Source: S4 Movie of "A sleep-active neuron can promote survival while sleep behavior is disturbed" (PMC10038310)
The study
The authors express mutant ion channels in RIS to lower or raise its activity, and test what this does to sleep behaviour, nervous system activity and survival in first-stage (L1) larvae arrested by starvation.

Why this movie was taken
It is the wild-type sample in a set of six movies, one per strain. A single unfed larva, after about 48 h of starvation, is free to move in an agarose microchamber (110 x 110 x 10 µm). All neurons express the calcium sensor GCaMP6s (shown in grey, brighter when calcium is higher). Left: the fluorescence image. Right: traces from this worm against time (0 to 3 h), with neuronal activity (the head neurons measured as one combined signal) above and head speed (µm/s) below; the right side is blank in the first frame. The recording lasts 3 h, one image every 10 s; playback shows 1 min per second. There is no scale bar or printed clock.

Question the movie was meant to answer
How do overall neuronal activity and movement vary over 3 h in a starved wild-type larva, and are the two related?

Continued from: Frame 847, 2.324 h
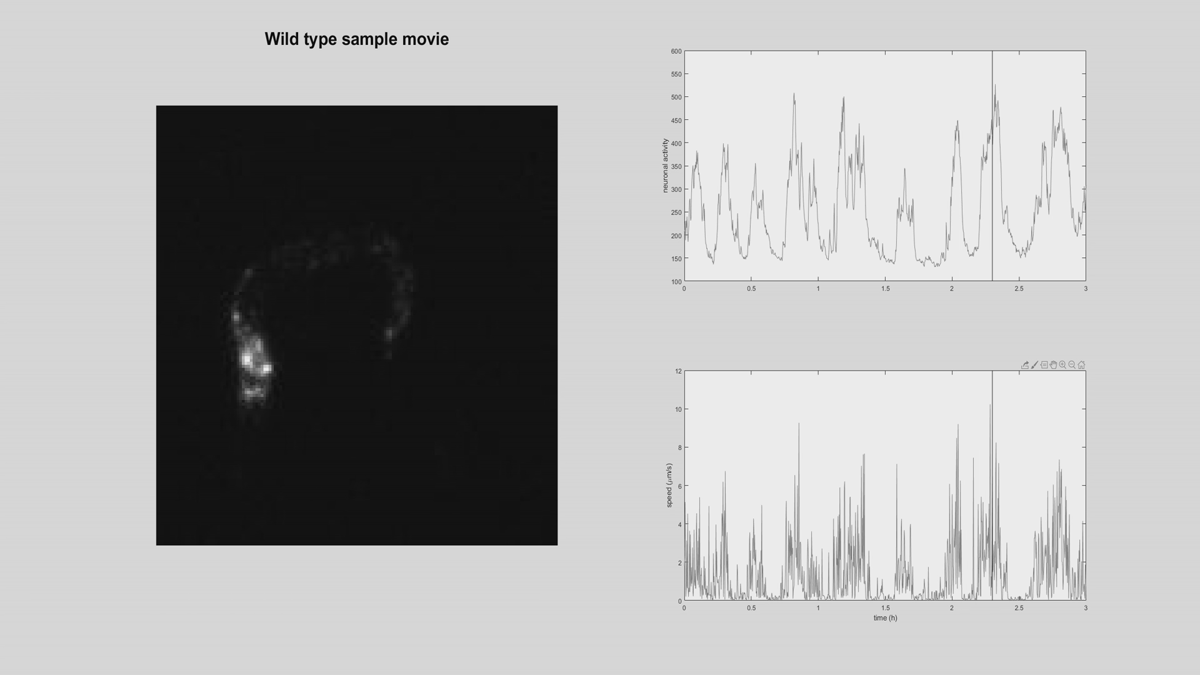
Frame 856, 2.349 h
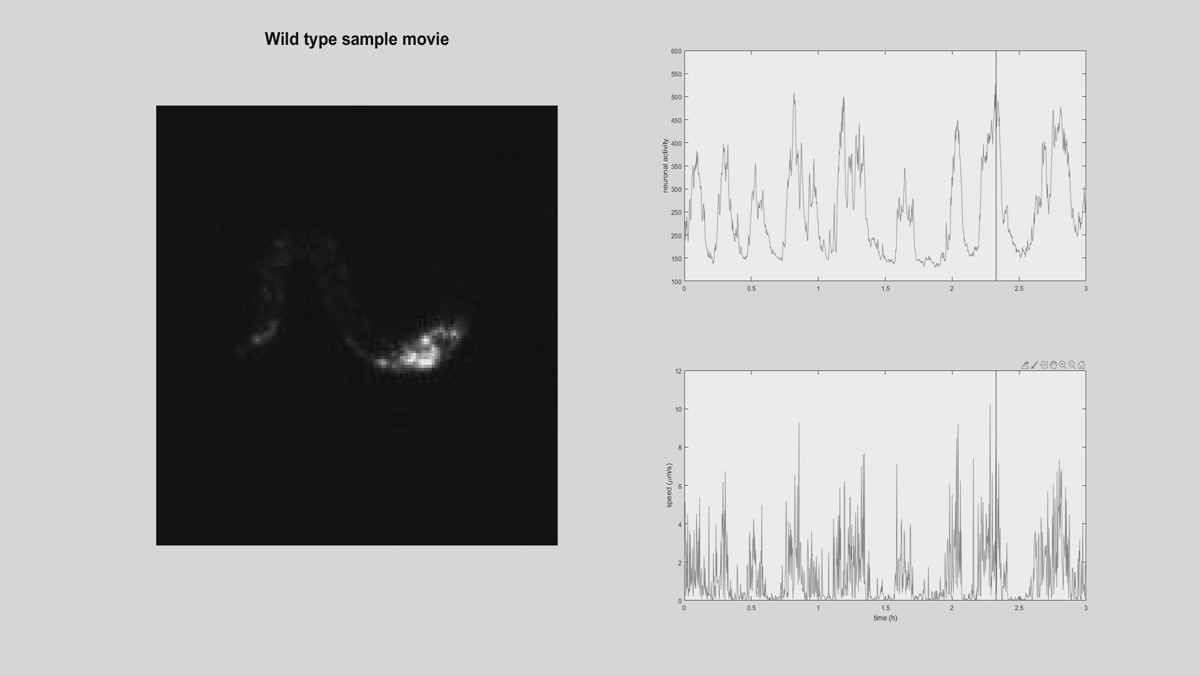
The larva reaches the most active state of the recording: by the marker, near 2.33 h, pooled head calcium climbs to about 525, its highest value, and head speed spikes again to about 8 µm/s. Within about a minute and a half the larva passes from an arch to an S-bend, curls into a ring, reopens and ends in a wave-like posture with its head turned to the opposite side. Motor circuits are therefore driving deep bends that change direction quickly, but images 10 s apart cannot separate forward crawling, reversals and turns.

The head ganglia remain bright in every posture. High calcium thus appears to be a sustained network state rather than a product of one bend, although motion and focus may add flicker. A tail spot brightens briefly in the ring, perhaps a tail neuron responding or simply coming into focus. Arousing drive probably now outweighs RIS inhibition; neither is measured.

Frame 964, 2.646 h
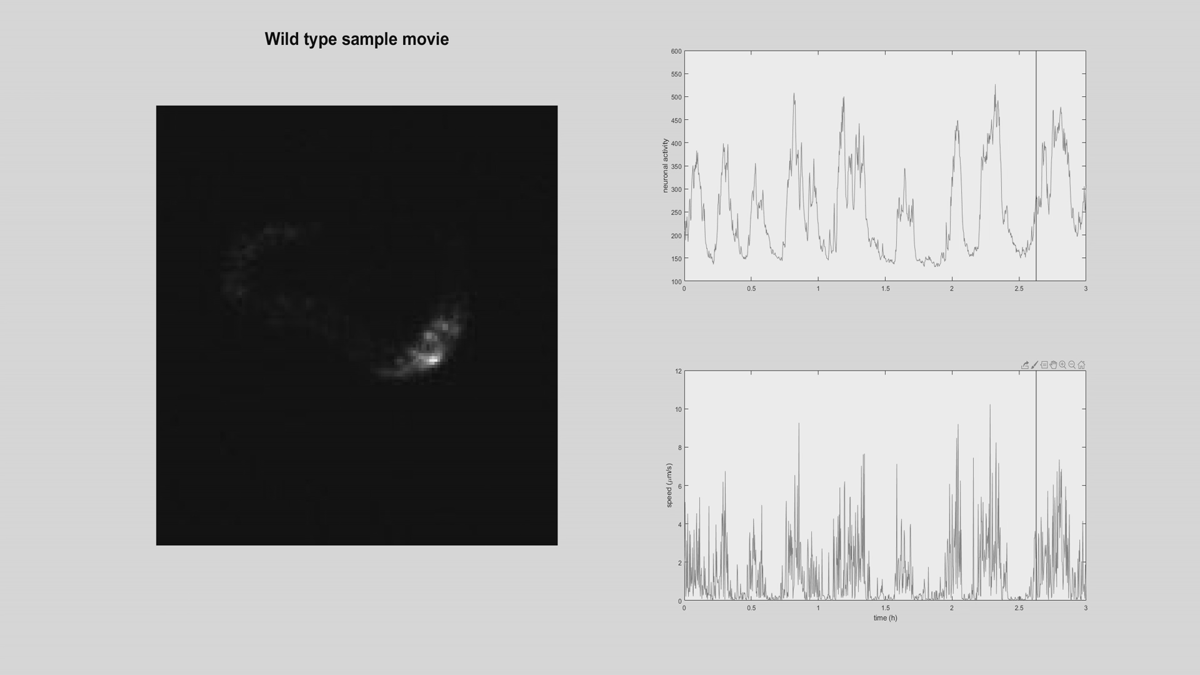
The larva drops from its most active state into a sleep-like rest, then begins to rouse. Pooled head calcium falls from about 525 to below 250 within a few minutes, rebounds slightly to about 265 with the last head movements near 2.4 h, then drifts down to about 155 near 2.55 h. The larva has already settled into a hook by about 2.43 h, with calcium near 210 and several head spots still distinctly bright, and they dim while it lies still. Movement thus stops before the head network fully quietens, so this slow decline is not simply lost motion signal. Inhibition by RIS could halt movement early and deepen afterwards, though fading arousing drive would look similar.

The hook is held for roughly ten minutes. From about 2.55 h the rear body slides slightly while the head barely moves, which head speed would miss. This may be an early sign of waking, since larger shifts follow from about 2.58 h.

Those shifts begin with calcium still near 180, and it passes 250 only about two minutes later, so movement again leads the broad rise. By the marker, near 2.63 h, the larva has repositioned, its head ganglia are brightening and head speed is 3-4 µm/s with calcium near 250-280. Locomotion does not require peak activation.

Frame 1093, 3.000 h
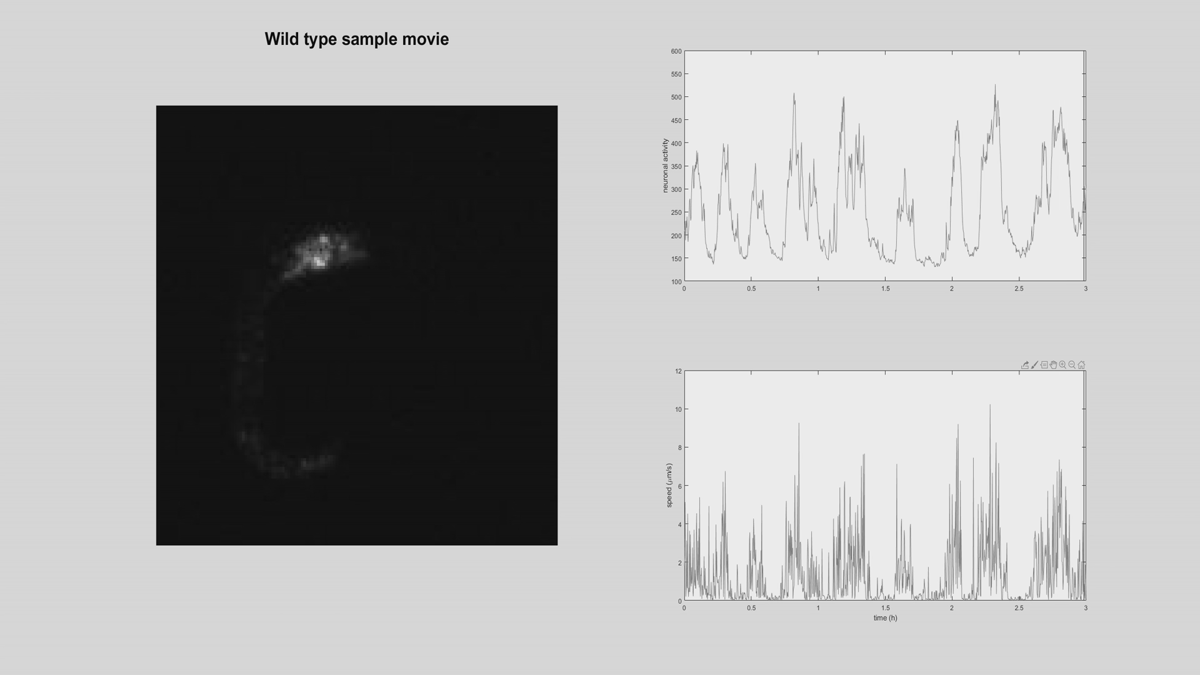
The larva completes its ninth main waking bout, quietens only partly and ends the recording probably rousing again. Pooled head calcium reaches about 400 near 2.68 h, dips to about 245, then climbs to 470-480 between 2.75 and 2.81 h, while speed peaks near 7 µm/s and the larva passes repeatedly through arches, rings and S-bends. Its head ganglia then dim and calcium falls to about 200 near 2.93 h, well above the sleep-like floor of 135-160. The larva keeps changing posture, so this was probably a pause rather than established sleep; calcium has since rebounded to nearly 300 and movement has resumed.

Over 3 h, the bouts peak at irregular intervals of roughly 12-29 min, which fits competing sleep and arousal circuits better than a strict clock. Head activity and movement are clearly related, but not locked: the larva shifted its whole body with dim ganglia near 0.19 and 2.16 h, stopped before they had fully dimmed near 2.43 h, and usually began to move before they brightened. RIS's role remains inferred; comparison with the altered-RIS strains must test it.

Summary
The starved larva's nervous system switches between two broad states, and its muscles mostly switch with it. In active bouts, many head neurons raise their calcium together, spots along the body and tail brighten too, and the larva bends, curls and crosses the chamber. In quiet spells the head ganglia dim and movement nearly stops. On the traces, pooled head calcium rises from a floor of about 135-160 to nine main peaks, near 0.1, 0.3, 0.53, 0.82, 1.2, 1.64, 2.04, 2.33 and 2.8 h. The strongest reaches about 525 at 2.33 h. The clearest sleep-like rests are near 0.63-0.72, 1.4-1.57, 1.73-1.92 and 2.43-2.57 h, the middle two broken by brief shifts of posture; other troughs are short or restless. Peaks late in the recording are as high as early ones, so activity shows no run-down over 3 h. In other work, quiescence in arrested L1s meets tests for sleep, pooled head activity falls during it, and RIS depolarizes at its onset (PMC6264389); RIS acts largely through FLP-11 (PMC4805538), which could produce the quiet states. RIS cannot be identified here, and fading arousal could look similar.

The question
Neuronal activity and movement both vary in irregular bouts, and they are clearly related: the two traces correlate at about 0.7. The frames at 1.187 and 2.324 h show bright head ganglia in a moving larva, and the full traces, first visible at 0.049 h, show speed bursts clustering under calcium peaks and near-zero speed in the deep troughs. The link is not strict. The whole body shifted near 0.19 and 2.16 h (about 5 and 7 µm/s) with dim ganglia, and the larva stopped near 2.43 h before they had fully dimmed. The movie answers the descriptive question clearly, for one worm. It answers cause only partly, because arousability and RIS activity were not measured and the order of events alone does not show what drives what. In the sister movies of RIS::egl-23gf(strong) and RIS::unc-58gf(strong), the pooled traces stay above about 220 and the larvae never settle into long rests, so the deep troughs probably depend on normal RIS function.

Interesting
1. Movement usually restarts before pooled head activity rises. In seven of the eight wakings from a trough, posture shifts began about 40 s to 4 min before sustained broad activation, most clearly near 0.72, 1.92 and 2.58 h. A few command and motor neurons may suffice to start movement, and movement may feed arousal back. Confidence is moderate for the order, low for the mechanism. Faster imaging with identified RIS, command and motor neurons would test it.

2. Rests are punctuated by sudden small shifts of posture with dim ganglia, near 1.44, 1.48, 1.8 and 1.83 h, which do not lead at once to waking. Near 1.08 and 1.12 h, larger curls with brief calcium rises also fail to start a bout. They could be failed arousals that renewed inhibition cuts short. Confidence is moderate for the events, low for the cause. Compare many rests, adding RIS and muscle calcium imaging and arousal stimuli.

3. A few head spots stay distinct in deep rests, as near 1.8 h, but the brightest pixels fall about 2.5-fold from the active state, against about threefold for the rest of the head. Cells with more GCaMP6s explain this more simply than sleep-active neurons. Confidence is moderate. A calcium-insensitive reference fluorophore plus a RIS-specific marker would settle it.

